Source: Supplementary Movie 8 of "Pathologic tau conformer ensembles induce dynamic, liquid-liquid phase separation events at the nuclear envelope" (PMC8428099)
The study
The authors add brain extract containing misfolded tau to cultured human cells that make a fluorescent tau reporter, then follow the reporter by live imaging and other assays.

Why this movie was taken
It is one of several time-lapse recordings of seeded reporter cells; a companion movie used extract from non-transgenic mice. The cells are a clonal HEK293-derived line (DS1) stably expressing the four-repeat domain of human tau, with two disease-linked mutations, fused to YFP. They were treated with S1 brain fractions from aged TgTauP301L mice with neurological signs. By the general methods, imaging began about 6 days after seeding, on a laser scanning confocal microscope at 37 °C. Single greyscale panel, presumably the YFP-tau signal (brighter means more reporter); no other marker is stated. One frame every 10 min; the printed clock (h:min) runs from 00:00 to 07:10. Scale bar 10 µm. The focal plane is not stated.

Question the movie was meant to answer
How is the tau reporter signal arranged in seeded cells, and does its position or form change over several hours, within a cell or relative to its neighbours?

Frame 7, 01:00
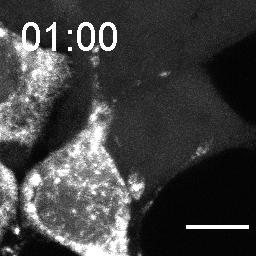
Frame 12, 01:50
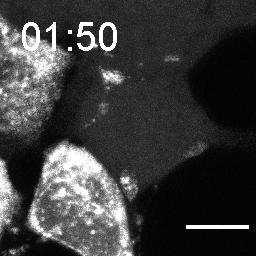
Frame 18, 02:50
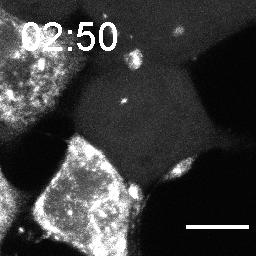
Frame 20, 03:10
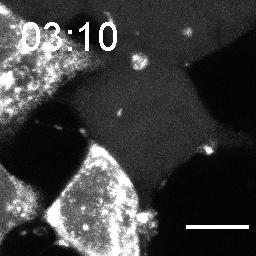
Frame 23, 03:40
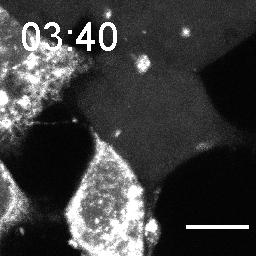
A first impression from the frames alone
A seeded cell leaves a micrometre-scale tau-rich body and beaded trail on its neighbours as its process retracts. Frames: the neck thins from 01:10 to 01:40. By 01:50 a tau-rich body about 3.5 µm long and a line of beads lie beyond a rounded cell end. The body stays at the seam and rounds up by 02:20-02:50. Knowledge: migrating cells can leave vesicles on retraction fibres, and tau assemblies can pass between cells by contact. Inference: ordinary motility may deposit pieces of tau-loaded cytoplasm directly on unconverted cells, a bulk shedding route distinct from secretion or nanotube transfer. Whether the body is membrane-bound, or holds seed-competent tau rather than ordinary cytoplasm, is unknown.

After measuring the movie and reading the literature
Retracting cell leaves a tau-bright fragment between neighbours
In one filmed event, a cell full of tau reporter pulls back a thick process and a piece about 3 micrometres wide separates and stays beside two dim neighbours for over five hours; the source paper already shows this event, as tau passing between clumped cells.

The movie contains one clear separation, in one cell. What it cannot test comes first: there is no membrane dye, no second plane, no marker of aggregated tau and no seeding assay, so fission, content and transfer are not shown.

The central cell, packed with tau reporter, withdraws a broad upper process lying between two dim neighbours. At 01:00-01:30 the swollen part of the process and the cell are one object. A neck is still measurable at 01:40; by 01:50 the path back to the cell is close to plain neighbour background, with beads along it and a rounded cell end. Frames 14-16 keep a small excess of 4-6 grey levels, so a very thin link is not ruled out. The body, some 3-4 um long, rounds to about 2.7 by 2.5 um by 02:20 and is followed to the last frame. The gap from the cell grows from 7 to 28 um while its signal does not decline. It begins on the seam between the dim cells and later lies mostly to the upper cell's side; whether it is inside that cell cannot be told.

The simplest account is that a retracting process broke. The body is about as bright as donor cytoplasm, so 'tau-rich' holds only against the dim neighbours. Spots left by a thinner left-hand process may be a second case, but they could not be tracked securely. The lower dim cell stays diffuse.

None of four other seeded movies repeats it. Bodies in Movies 4 and 7 run along threads into a cell, beaded threads in Movie 9 are drawn back, and Movie 11 shows no such process. The seed-free control has almost no bright spots, but also no bright cell beside dim ones, so it cannot show whether plain cytoplasm is shed too.

The source paper already uses this event. Supplementary Figure 1a arrows this body as tau transferred between clumped cells, under a nanotube heading, while the text says tubes were not visible in clumped cells and seeding of recipients is untested. The first reader's addition is the mechanism: breakage on retraction. The pixels favour it here. But bead strings and bodies left on retraction are a known class, and contact-dependent tau transfer is known, including in a study that used DS1 cells. A limited search found no paper joining the two for tau. This is a published observation with a better-fitting, unproven mechanism.

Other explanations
1. Passage through a nanotube-like extension (the paper's heading), 10-15%. For: bodies travel along threads in Movies 4 and 7. Against here: the body is the broad neck itself, left as the cell withdraws; the paper says tubes were not visible in clumped cells.
2. Still joined out of plane or by a very thin thread, 10-15%. For: unstated focal plane, small path excess in frames 14-16. Against: 28 um gap at the end.
3. Migrasome on a retraction fibre, a special form of the best explanation that cannot be separated. For: about 3 um, at a branch point, beaded fibre; published sizes 0.5-3 um. Against: those mature over hours on thin tethers, this is a broad piece pinched off in tens of minutes; no marker.
4. Process of the left or upper cell, about 5%. For: a beaded thread runs upward from the body. Against: the body is continuous with the central cell beforehand.
5. Focus drift or display artefact, under 3%: tracked in 34 of 34 frames with neighbours in view.

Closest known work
PMC8428099 (source; passages and figures opened): the same event, labelled tau transfer between clumped cells. Left as new: only the reading as breakage on retraction.
PMC7721367 (opened, passages): includes DS1 tau RD-YFP cells; in CAD cells 94% of K18 fibril transfer was contact dependent and supernatant transfer negligible, attributed to nanotubes; no process-breakage shedding in the passages read.
PMC5096005 (opened, passages): tau fibrils move inside nanotubes between neuronal cells at about 2.8 um/min; tube transport, not a pinched-off piece.
PMC11473597 (opened, passages): review of migrasomes and bead-like retractosomes, left by retracting cells and taken up by neighbours; same form, no tau result in the passages returned.
PMC10023159 (not opened; abstract only): worm exophers engulfed by neighbouring skin; bulk shedding in another organism.
Titles/abstracts in checks gave no paper on tau-loaded process fragments left by retraction.

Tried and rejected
Late rise in body signal (about 32 to 40 thousand) as recruitment of neighbour tau: shape, focus and saturation also change, not claimed.
Seam position as proof of internalisation: jumps 2-3 um between frames, not claimed.
Second event as a firm repeat: spots found in 25 of 26 frames but position and area jump, so only a possible case.
Brightest-path test as proof of complete separation: frames 14-16 are 4-6 grey levels above the control mean; frame 9 was uninformative because the body itself was taken as part of the cell.
Puncta count: median 0 (max 3) per frame in control Movie 6 against 19-29.5 in main and Movies 4, 7, 9; it counts inclusions inside cells, so it is not a shedding rate.
Copies sought in Movies 4, 7, 9: bodies travel or withdraw into a cell instead. Movie 11 has no such process.

